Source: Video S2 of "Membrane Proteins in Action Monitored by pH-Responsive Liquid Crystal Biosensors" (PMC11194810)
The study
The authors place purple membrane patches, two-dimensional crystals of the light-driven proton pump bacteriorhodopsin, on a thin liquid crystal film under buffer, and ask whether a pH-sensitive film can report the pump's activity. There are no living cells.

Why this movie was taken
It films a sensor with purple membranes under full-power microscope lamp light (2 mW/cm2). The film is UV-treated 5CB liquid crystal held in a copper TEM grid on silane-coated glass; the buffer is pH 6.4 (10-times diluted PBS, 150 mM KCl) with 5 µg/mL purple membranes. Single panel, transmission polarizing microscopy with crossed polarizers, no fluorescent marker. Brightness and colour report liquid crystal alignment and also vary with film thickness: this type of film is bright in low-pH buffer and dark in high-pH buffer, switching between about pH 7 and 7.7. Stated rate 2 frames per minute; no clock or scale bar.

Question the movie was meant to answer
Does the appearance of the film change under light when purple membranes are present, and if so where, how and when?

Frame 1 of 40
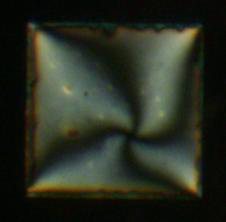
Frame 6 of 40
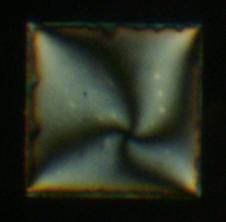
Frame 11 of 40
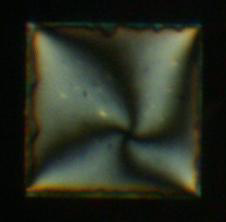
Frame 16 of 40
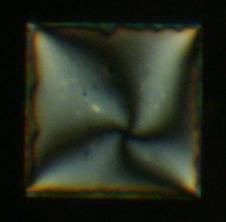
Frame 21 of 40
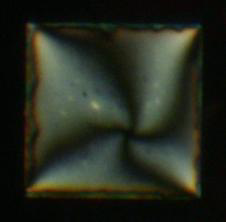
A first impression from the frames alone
A nearly fixed spot starts to travel only after another merges with it, twice at nearly the same site. Frames: in the first minutes one bright spot stays almost fixed beside the brush until an inner spot reaches it (frames 8-9), and the merged spot then moves outward. Around frames 25-31 another faint spot sits close to the same place, is joined by an inner spot, and the product leaves on almost the same path. By frame 40 a further faint spot follows behind. Inference: this site may be a shallow trap set by film curvature or director distortion, from which a body escapes when merging increases its size or elastic charge. Chance remains possible with two events.

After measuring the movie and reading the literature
Moving spot sweeps up a loitering spot, twice
Twice in 20 minutes a bright spot loitering near the centre of a liquid crystal film was joined by a spot already drifting outward, and the merged spot went on outward along the same track, but other spots travel outward without merging, so merging is not shown to set them free.

Purple membrane patches lie on a thin liquid crystal film whose dark brushes radiate from a central defect. The first reader saw a bright spot stay beside one brush until an inner spot reached it, after which the pair travelled outward, and saw this again later at nearly the same place.

The observation holds for 2 of 2 events, in one film. The first resident has no measurable net drift for eight frames, while a pinned dark mark jitters by only 0.3-0.4 px. It merges between frames 8 and 9. A second resident, 2.7 px from the first site but resolved for only five frames, is joined between frames 29 and 30. The two products share a path to within 2 px, are brighter than either partner and do not separate again.

The interpretation, a trap from which merging releases the body, is not supported. The test it needs, single spots leaving the same site compared with merged ones, could not be made: no single spot was seen to leave it. What can be measured mostly points elsewhere. In both events the inner partner was already moving at 1.8 px/frame. The first product almost stops for seven frames at another place and restarts with no merger seen, and the second passes that place without stopping. Four unmerged spots elsewhere moved at 2.6-3.5 px/frame, and two in the right-hand sector went from about 1 px/frame to faster outward motion without a visible merger. A faint follower moves along the inner part of the track alone at 1.9 px/frame.

Some measurements go the other way. Both products were faster than the incoming spot (2.24 against 1.82 and 2.47 against 1.77 px/frame) and turned onto a steeper course, so they do not simply continue its motion. No unmerged spot was as still as the first resident. In the one merger tracked in Video S5 the resident stayed slow, but its speed rose from 0.15 to 0.32 px/frame.

The best account is that a patch in a general outward drift sweeps up a loitering one. The cause of the drift, and of the turn, is untested. A weak local trap is not excluded.

The paper states in general that patches move and merge, and its SI Figure S7 shows this film untracked. Paths set by director distortion are known for colloids in nematics, and patch fusion on another support. The decisive test is many grid squares at a higher frame rate, asking whether single spots leave slow sites as often as merged ones.

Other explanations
1. Trap and release by merging (about 15%). For: 2 of 2 residents left only after merging; site shared within 3 px; both products faster than B. Against: B already mobile in 2 of 2; product 1 stalls and restarts unpaired; 1 of 1 tracked S5 merger gives only 0.15 to 0.32 px/frame; unmerged spots move as fast elsewhere. Not refuted: no single spot left this site, and the follower passed inward of it.
2. A slow zone beside the brush (flow stagnation or elastic plateau), where joining merely shifts A onto the moving track (about 20%). For: product appears 4-6 px from A's last position, on the track, and takes the track's direction. Against: nothing here measures flow or force, and two events cannot separate it from the best explanation.
3. Optical overlap without joining (about 4%). Against: the pair never separates again over 10-30 frames and the product is brighter than either. For: in the first frame after, amplitude is below the sum (30 against 47; 34 against 52).
4. Stage drift or compression (about 1%). Against: pinned spot sd 0.3-0.4 px; displacements exceed 10 px.

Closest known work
PMC11194810 (source, opened): nearest; states patch mobility and merging in general. Left as new here: only the two-event timing, shared site and speeds in Video S2.
PMC6155032 (passages opened): colloids in a nematic follow paths set by director distortion, with stable, metastable and unstable sites; differs in solid colloids near wavy walls, and the release read there was not by merging.
PMC7849249 (passages opened): purple membrane patches fuse when densely immobilised on a carbon nanomembrane; no liquid crystal, no moving spots.
PMC5793522, PMC5698452, PMC6331558 (abstracts in search results only): long-range elastic forces between particles in nematics.
No paper found on mobilisation by merging at a liquid crystal-water interface, in six searches of open PubMed Central titles and abstracts.

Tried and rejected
Trap-and-release as the default (B already mobile, stall and restart without merger, S5 merger). Stage drift (pinned spot). Optical crossing (product brighter, never re-separates). The first fit of the pinned dark spot was misplaced and was redone. A merger at the frame-23 restart was looked for: the nearest inner spot was more than 20 px away. Peak lists include noise and brush-edge peaks below about 8 grey levels; single-spot tracks were linked by hand on integer pixels, so their standard errors are only indicative and a merger with a spot too faint to see cannot be excluded.

